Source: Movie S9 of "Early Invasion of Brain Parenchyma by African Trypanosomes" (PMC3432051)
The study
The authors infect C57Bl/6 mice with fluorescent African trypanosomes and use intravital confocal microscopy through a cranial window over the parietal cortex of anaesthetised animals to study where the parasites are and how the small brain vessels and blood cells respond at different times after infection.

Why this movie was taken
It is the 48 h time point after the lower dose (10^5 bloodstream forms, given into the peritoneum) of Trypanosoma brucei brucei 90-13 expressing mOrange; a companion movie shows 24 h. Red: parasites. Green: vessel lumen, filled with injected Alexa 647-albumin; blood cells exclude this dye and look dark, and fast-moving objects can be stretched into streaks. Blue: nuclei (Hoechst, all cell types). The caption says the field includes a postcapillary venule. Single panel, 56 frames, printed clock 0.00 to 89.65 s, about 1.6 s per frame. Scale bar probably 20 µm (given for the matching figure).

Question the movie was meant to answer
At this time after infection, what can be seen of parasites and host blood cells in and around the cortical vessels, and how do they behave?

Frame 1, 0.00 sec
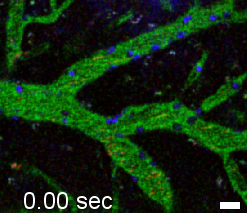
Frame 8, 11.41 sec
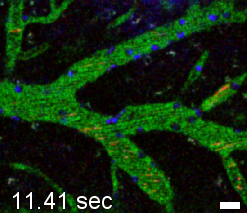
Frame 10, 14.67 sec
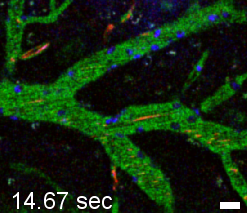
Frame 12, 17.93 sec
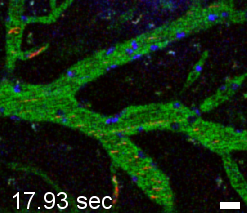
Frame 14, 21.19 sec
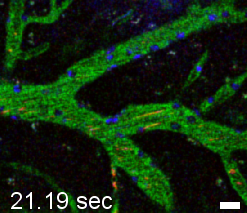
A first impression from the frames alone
Two wall-attached cells creep toward each other, one apparently against the flow. Seen: the dye-excluding cell drifts about 6-7 µm toward the trunk, while the small nucleus farther along the same wall moves about 5 µm away from it. Their gap narrows from roughly 37 to 26 µm, while the wall nuclei of the lower branch hold. Late in the movie the small nucleus looks dimmer and rounder and seems to exclude albumin. Flow here is inferred to run toward the trunk, because rolling cells elsewhere go that way. Passive drag cannot easily explain opposite motion on one wall. Inference: at least one cell is actively crawling, perhaps toward a shared wall cue or toward the other cell, and perhaps rounding up into the lumen. Monocyte crawling in venules is known; convergence of two cells may be chance.

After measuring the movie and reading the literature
One vessel-wall blood cell crept against the flow
In one brain venule of a trypanosome-infected mouse, 1 of 20 tracked nuclei crept clearly against the inferred blood flow while its neighbour, like most moving cells there, went with the flow; their approach is no closer than chance would give.

White blood cells that stick to the wall of a brain venule can be swept along, roll, or crawl. Only crawling readily carries a cell against the flow. The first reader saw two wall cells approach each other, one apparently upstream, and suggested a common cue.

Three things could not be tested here: flow was not measured directly, depth was not recorded, and the cells carry no identifying label. The test of convergence could be run and came out against the cue.

The motion is real. The small nucleus moved 4.5 px upstream at a steady 3.9 px/min and the dark cell 5.4 px downstream, while the field drifted by at most 0.3 px. The albumin dye gave the strongest test. Where the small cell had been, dye filled in (36 to 99); where it arrived, dye was lost (124 to 77). The dark cell did the same. Both are bodies in the lumen that changed place.

Two parts of the description need correcting. Fig 7 carries a 20 µm bar over about 15% of this field, against 8% for the movie bar, so the stated distances may be double the true ones. The small nucleus dims to a third, yet excludes less dye late than early. It may be sliding partly out of focus, and rounding up is not shown.

Of 20 usable nuclei, 9 moved at least 2 px downstream, 2 upstream and 9 less. The second upstream cell moved mostly across its vessel, so only one is clear. Downstream is itself inferred, from these cells, from streak tilt if the scan runs downward, and from the authors' naming of the vessel.

Shuffling the 20 displacements over the vessel positions produced an approach this strong in 28% of trials, and 7 of 16 neighbouring pairs closed against 5.7 expected. One pair that never touches shows no attraction.

No other movie repeats it. Two larger shifts in S7 and S8 proved not to be crawling; S4 and S5 are too short, and S6 was only viewed.

The source paper calls these cells probable monocytes, partly for 'amoeboid movement'; Figs 4, 6 and 7 show no direction of crawling. Monocytes crawling against flow in brain postcapillary venules were later filmed in uninfected mice (PMC7062284), and 20-35% of crawling monocytes in spinal cord vessels go upstream (PMC5332504). The cells here are slower than typical patrolling monocytes, so identity stays open. What remains is one unlabelled example of a familiar behaviour in a new infection.

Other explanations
Focus change or a tilting wall nucleus (about 12% for the small cell). For: it dims to a third and excludes less dye late. Against: most neighbours keep brightness and position, and the dye refill needs a luminal body to move; but an oblique body sliding in depth could do part of this, and some depth motion probably accompanies the crawl.
Shared cue or mutual attraction (about 3%). For: gap closes, and it is the strongest of 16 neighbouring pairs. Against: shuffle P=0.28; one pair, no contact.
Flow the other way, so that 9 cells crawl upstream (about 3%). Against: branches would then diverge like an arteriole.
Local backflow near the bend (about 2%). Against: streaks over the bend are orderly; the layer next to the wall is not resolved.
For the dark cell alone, slow rolling or drag fits as well as crawling.

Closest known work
Nearest: PMC7062284 (opened, passages): monocytes crawl against blood flow along brain postcapillary venules in naive CX3CR1-gfp mice (S1 Fig, S2 Video), and Ly6C-low cells accumulate after Cryptococcus. Same organ, vessel type and behaviour; what is left as new is only the setting, 48 h after T. brucei, in unlabelled cells. PMC5332504 (opened, passages): about 20% of crawling CX3CR1-GFP+ cells in spinal cord vessels go against the stream, about 35% at peak EAE; here 2 of 11 movers, compatible but tiny. PMC5742122 (opened, passages): review; patrolling goes with or against flow at ~12 µm/min in microvessels; the cells here are slower (2-4 µm/min by either scale), which fits poorly with typical patrolling. PMC4102563 (opened, passages): in cerebral malaria GFP+ cells typically travel with the flow, like the majority here. PMC4400075 (listed, not opened): lymphocytes in cortical meninges of T. brucei mice.

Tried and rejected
Drift (<=0.3 px) and repeated frames (frame differences 10-14, none near zero) rejected. General bleaching rejected: most nuclei lose far less than the small one's two thirds, though venR239 also nearly halves (74->40). A Gaussian fit to the dye hole failed near the wall, so fixed-site refilling was used. In the first tracker the dark192 track jumped to a neighbour. Set aside in the second: up186_19 (lost), mid64_112 (jumped), blue109_120 (doublet; -2.4 px net but slope +0.1). up130, earlier doubtful, was checked: dye refilled its old edge (63->107) and blue rose at the new site (48->113), so it did move, mostly across the vessel. Convergence beyond chance: tested, not found. The shuffle uses hand-ordered neighbours along vessels.

